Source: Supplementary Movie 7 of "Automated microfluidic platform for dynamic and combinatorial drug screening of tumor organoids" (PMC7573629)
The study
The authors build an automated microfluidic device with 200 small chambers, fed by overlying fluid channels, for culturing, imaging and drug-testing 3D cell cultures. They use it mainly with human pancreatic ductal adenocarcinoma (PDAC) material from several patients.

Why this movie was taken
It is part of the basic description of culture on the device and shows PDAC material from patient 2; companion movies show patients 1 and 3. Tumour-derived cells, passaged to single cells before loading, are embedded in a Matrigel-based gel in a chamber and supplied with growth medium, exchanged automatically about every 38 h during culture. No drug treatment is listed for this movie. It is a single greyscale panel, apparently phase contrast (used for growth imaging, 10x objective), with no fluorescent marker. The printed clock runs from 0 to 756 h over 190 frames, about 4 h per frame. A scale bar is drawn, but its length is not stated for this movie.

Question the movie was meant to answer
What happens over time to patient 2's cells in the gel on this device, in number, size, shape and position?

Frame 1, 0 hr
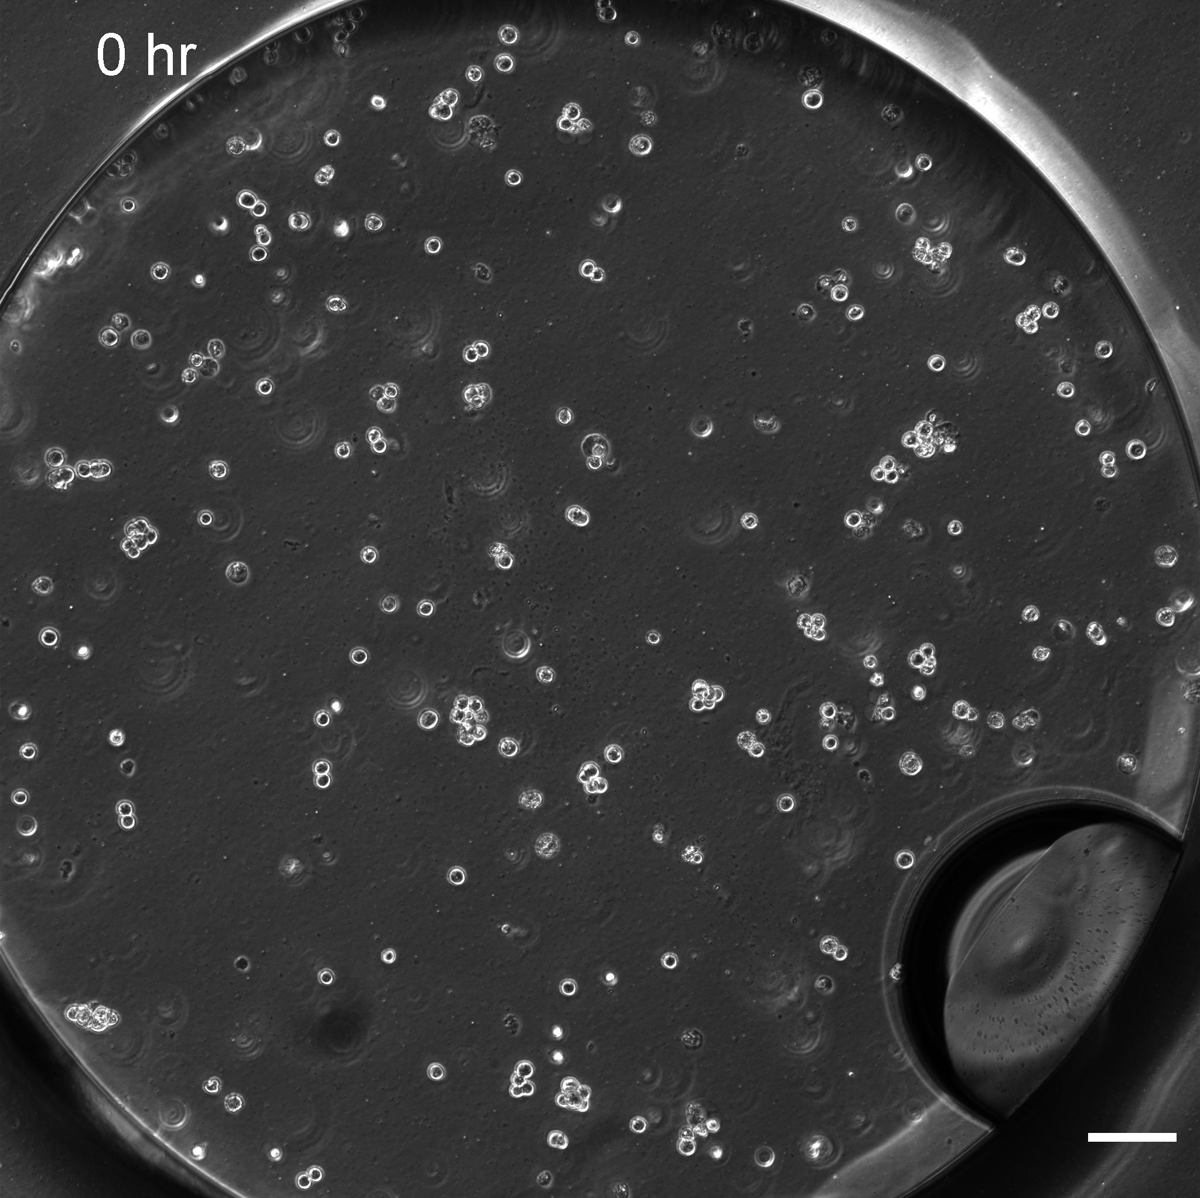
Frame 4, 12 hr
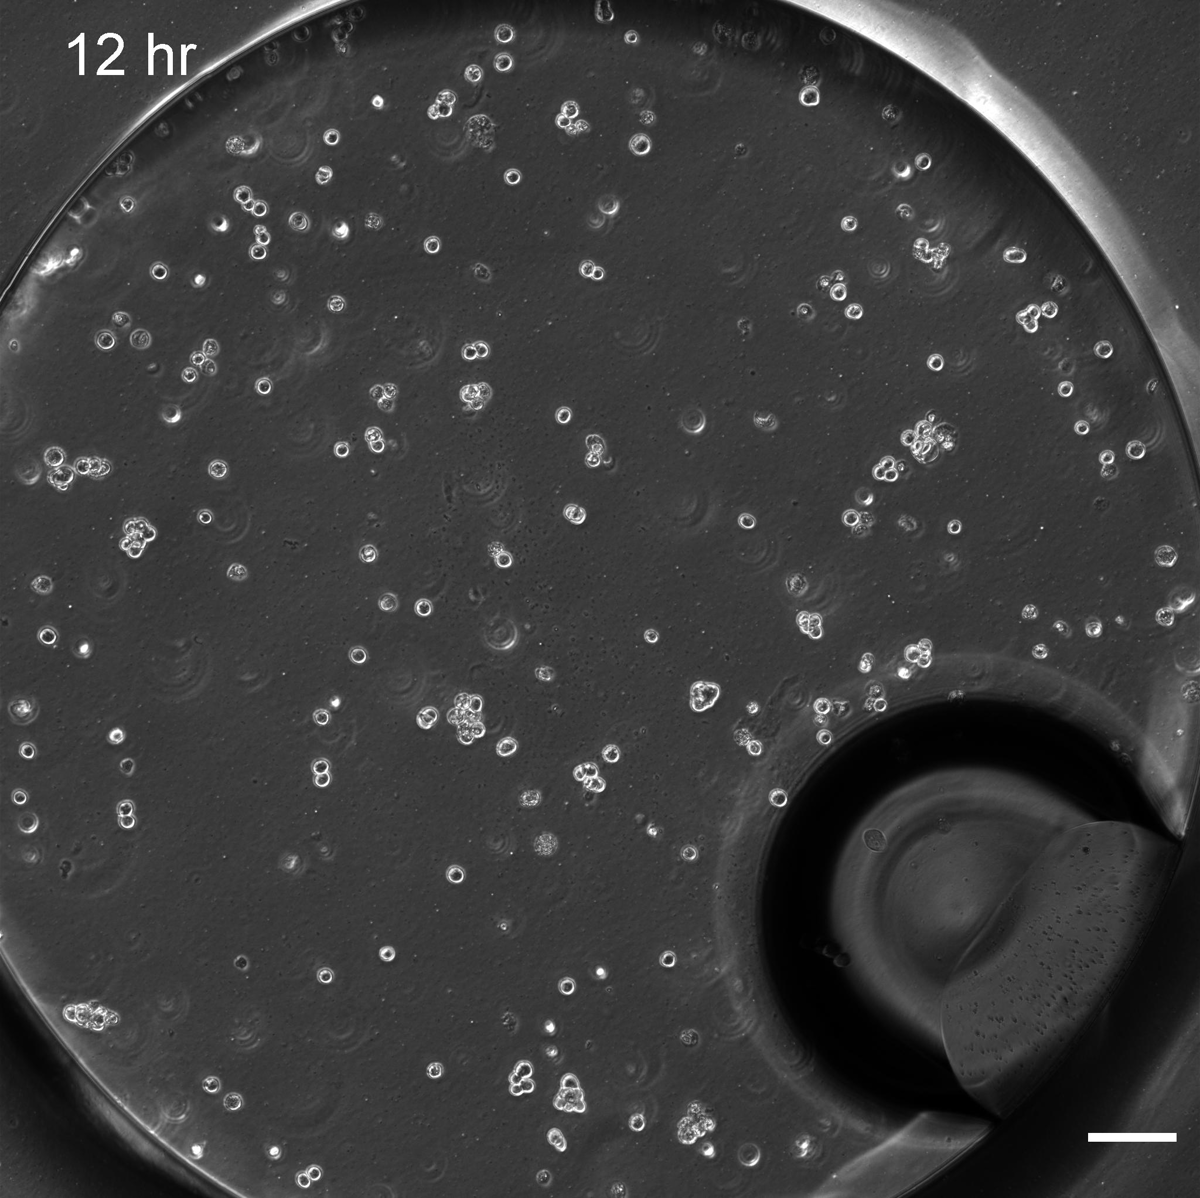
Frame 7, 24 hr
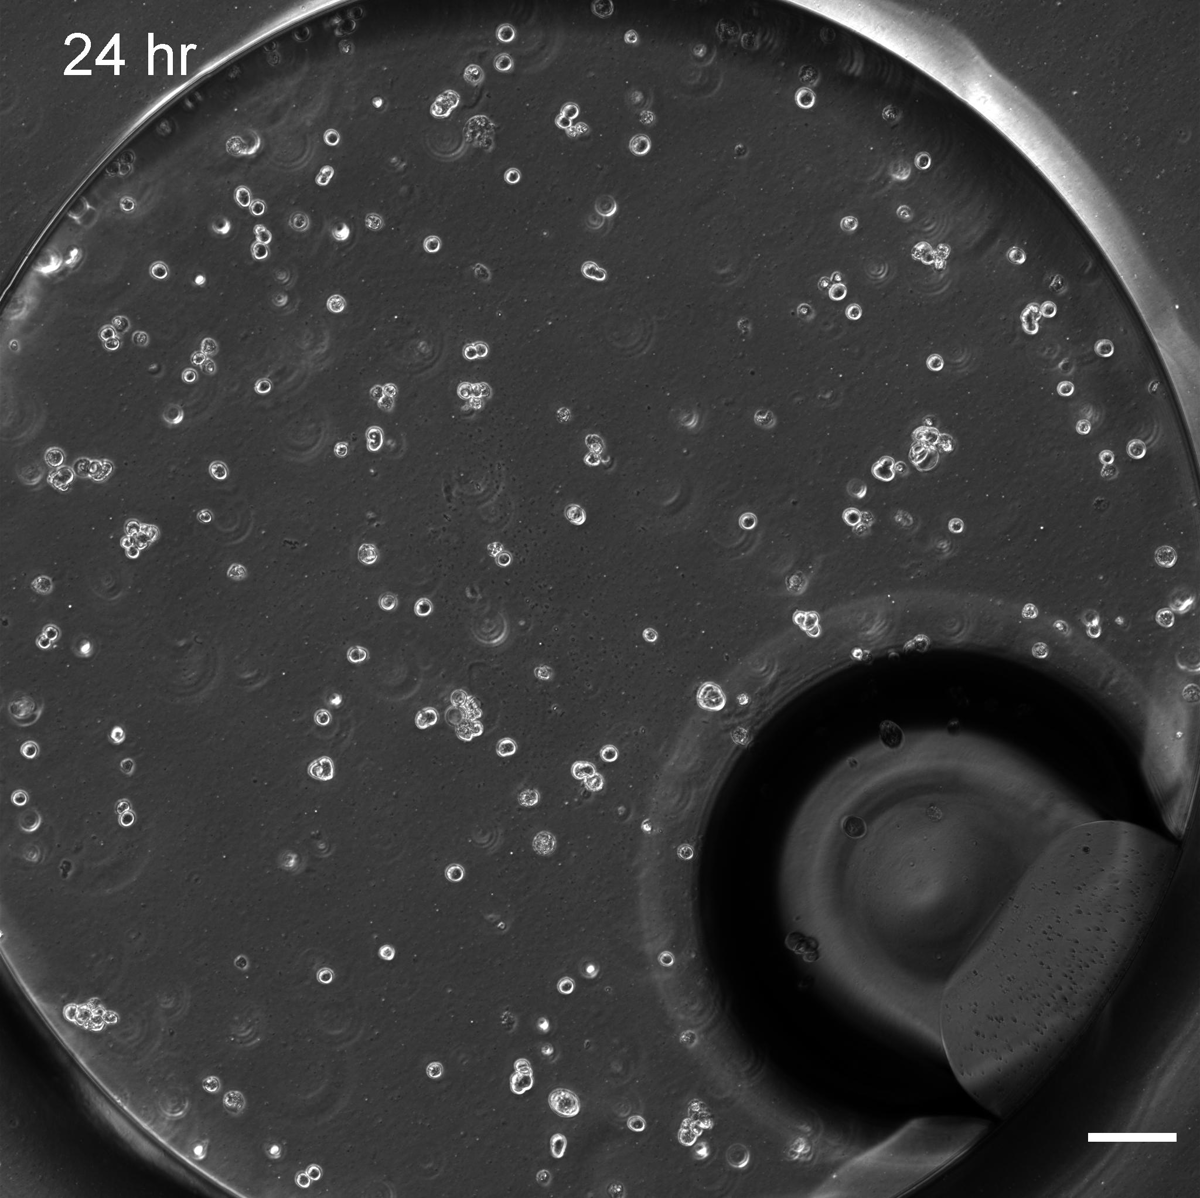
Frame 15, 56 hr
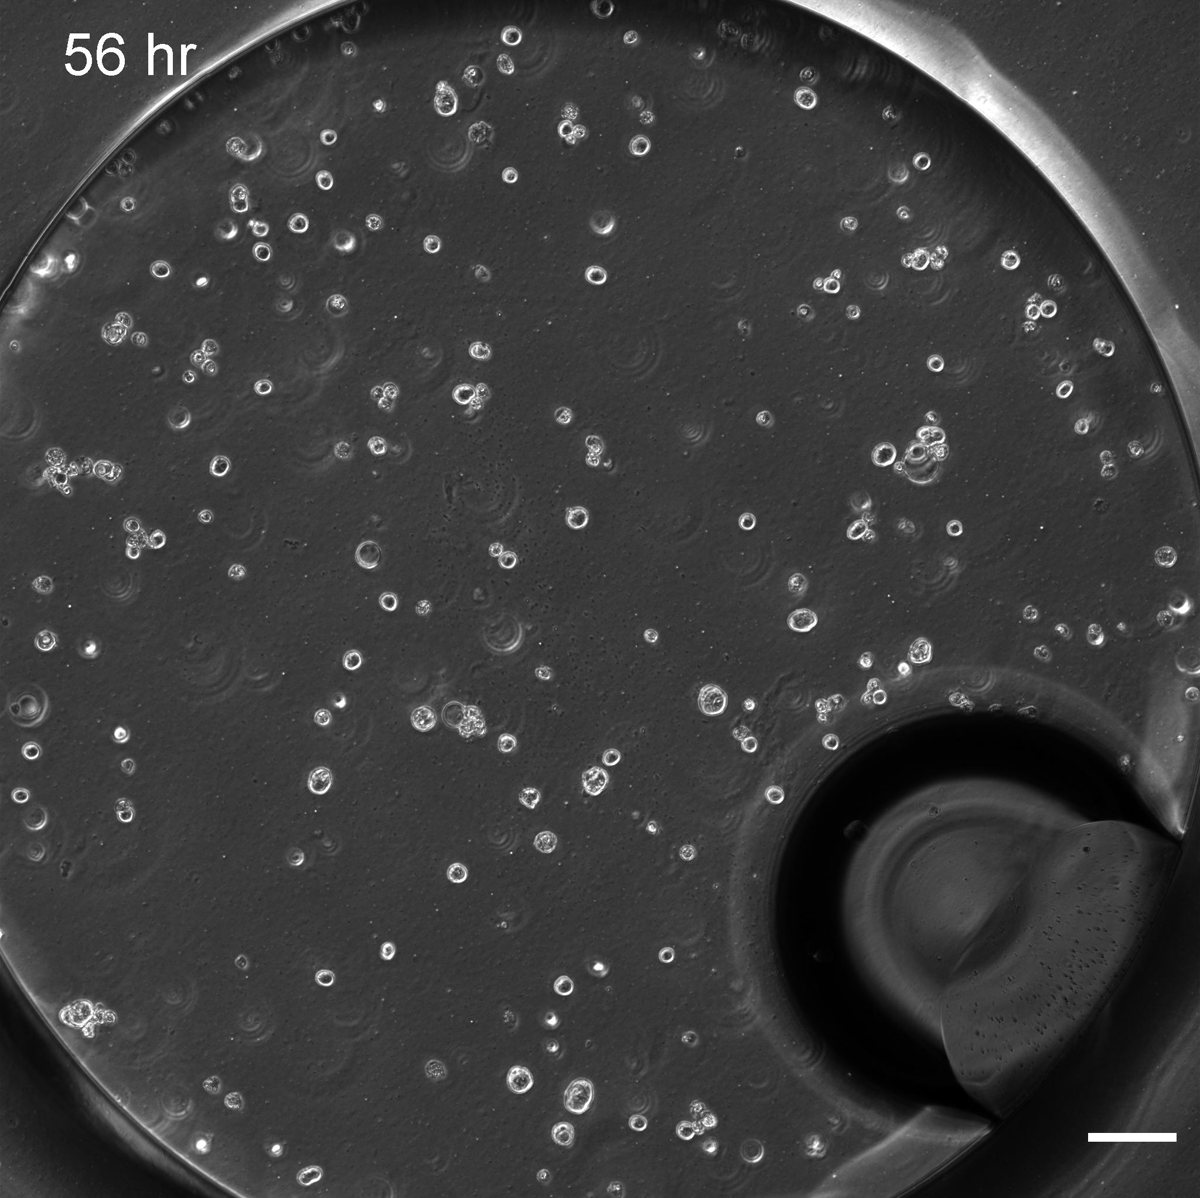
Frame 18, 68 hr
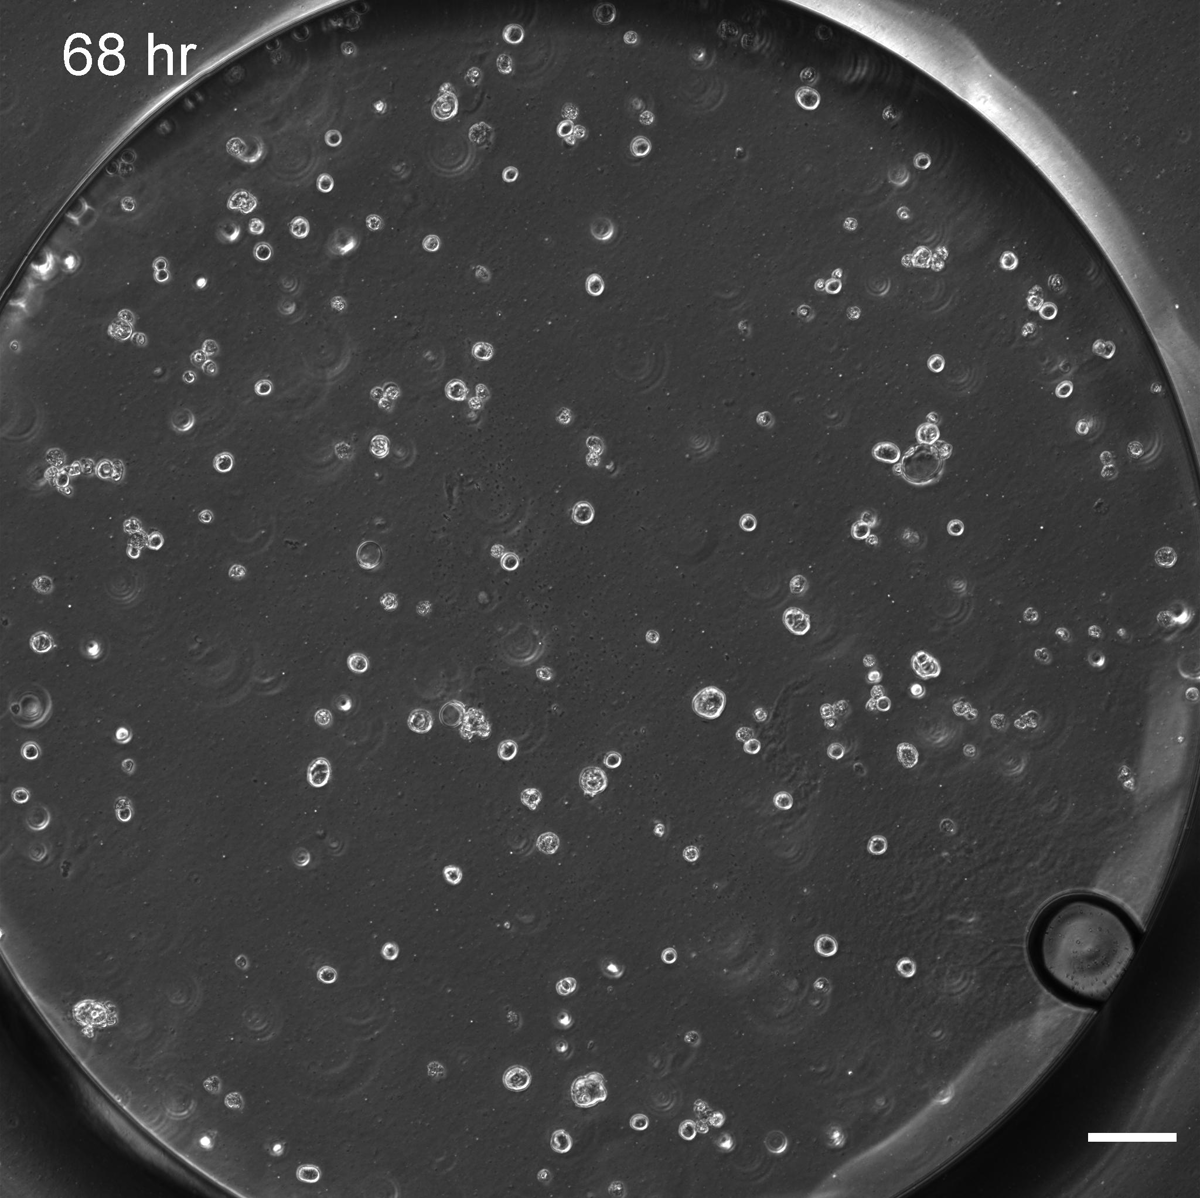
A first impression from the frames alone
An intensely refractile, dead-looking body becomes a late cyst. Seen: a small bright body at 0 h can be followed at nearly the same place through 108, 164, 248, 276, 324 and 408 h. It gains a halo, is clearly larger by about 496 h, and is a smooth ringed cyst by 560-604 h that still widens to 756 h. The upper-left-of-centre bright body (bright by about 148-172 h) follows a similar course. Established: high phase brightness is often read as rounding or death, but a round cell away from focus can also act as a lens. Inference: some founders persist through a long quiescent or poorly spread phase before growing. This weakens the reading in note 0 that such bodies are probably dying. Enlargement before the 548 h focus step argues against focus alone. Other bright bodies stay small, so brightness does not predict fate.

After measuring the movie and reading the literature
A bright "dead-looking" cell grew into a cyst
One small, intensely bright cell that looks dead can be followed without a break until it is a hollow cyst, with slow but measurable growth from early on; its brightness probably comes from lying off the focal plane, which was not tested directly.

Untested first: there is no z-stack and no viability or cell-cycle marker, so whether the bright body was off focus, injured or resting is inferred.

A small, saturated bright body in the lower centre of this pancreatic cancer culture was proposed to look dead, lie dormant, and then become a cyst. It can be followed through 190 of 190 frames, with no other body seen entering its place, and ends as a hollow cyst about 71 px wide. The second body named was not a bright body at the start: it left an in-focus cluster, became an ordinary ring, and turned bright later. Of eight isolated bright spots at frame 1, two securely become cysts, two fade to faint rings, and four have no secure fate. Brightness therefore does not fix fate.

Long dormancy is not supported for the main body. It looks two-lobed within about 15-28 frames, stays 10% wider from frame 28 and is doubled by frame 104, all before the focus step at frames 137-138. Its early slope is lower, though, and the second bright body that became a cyst was flat to about frame 40, so a slow start remains possible. Its 4.9-fold widening is within or near that of five other cysts (3.6- to 5.3-fold); a sixth, which began as a cluster, widened 2.2-fold, and four tracks failed.

The likely reason for the brightness is that the cell acts as a lens off the focal plane. When the whole view changes at frame 138, the body's dark centre widens in one frame; but it already had a dark centre, so the change was partly gradual. In the patient 1 movie, one of two adjacent bright dots grows and turns to a ring in one frame as the view changes, and the other stays bright and small. In the patient 3 movie nearly every starting cell is bright and many cysts form, though exposure also varies.

The source paper shows single cells becoming cysts; in the parts read it does not discuss bright founders, and its supplementary figures were not opened. OrganoID notes organoids moving in and out of focus. Times in hours should not be quoted: Fig. 2a shows this field, and its Days 0 to 7 match by eye frames that the movie clock spreads over about 23 days. The finding is best read as an ordinary founder seen through defocus.

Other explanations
1. Slow or quiescent phase, then activation (the reader's inference). For: A's early slope is about half its final slope; #2 is flat to about frame 40. Against, for A: no plateau, lobed shape by frames 15-28. About 0.15. Untested: no cell-cycle marker.
2. A truly injured, rounded cell that recovered. Not excluded by phase contrast. About 0.05.
3. An already large organoid out of focus from the start. Against: about 2.5-fold widening before the step; about 6% at the step itself. About 0.04.
4. Another body moved into the site. Against: unbroken track and frame-by-frame view. About 0.01.

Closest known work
PMC7573629 (source; passages and Fig. 2 opened): same growth from single cells to cysts; does not, in what was read, follow a bright founder. PMC9645660 OrganoID (passages opened) is the nearest other paper: human PDAC organoids, phase contrast and brightfield, tracked singly; it states that organoids move into and out of the focal plane; bright founders becoming rings are not described in the passages read. Openings only, not opened: PMC5871765 OrganoSeg, PMC10060271 OrBITS, PMC8346364 3D Live-Seq. The search for defocus brightness returned only optometry papers, so the lens effect rests on established optics. Left as new: only the caution, from 3 tracked bodies, that solid brightness in such movies is not proof of death.

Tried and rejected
Drift as the cause: cumulative shift at most about 6 px, steps above 2 px only at frames 138 and 188. Calibrating the clock by a medium-exchange period: autocorrelations weak and inconclusive. Automatic tracks of #7 and #10 jumped to neighbours; the first Movie 6 track (the dot that stayed small) ended on a neighbouring cyst; these were not used, and those fates rest on image strips. Four backward tracks of cysts failed. No fate census of in-focus founders was done, so growth odds of bright and ring-like founders were not compared.

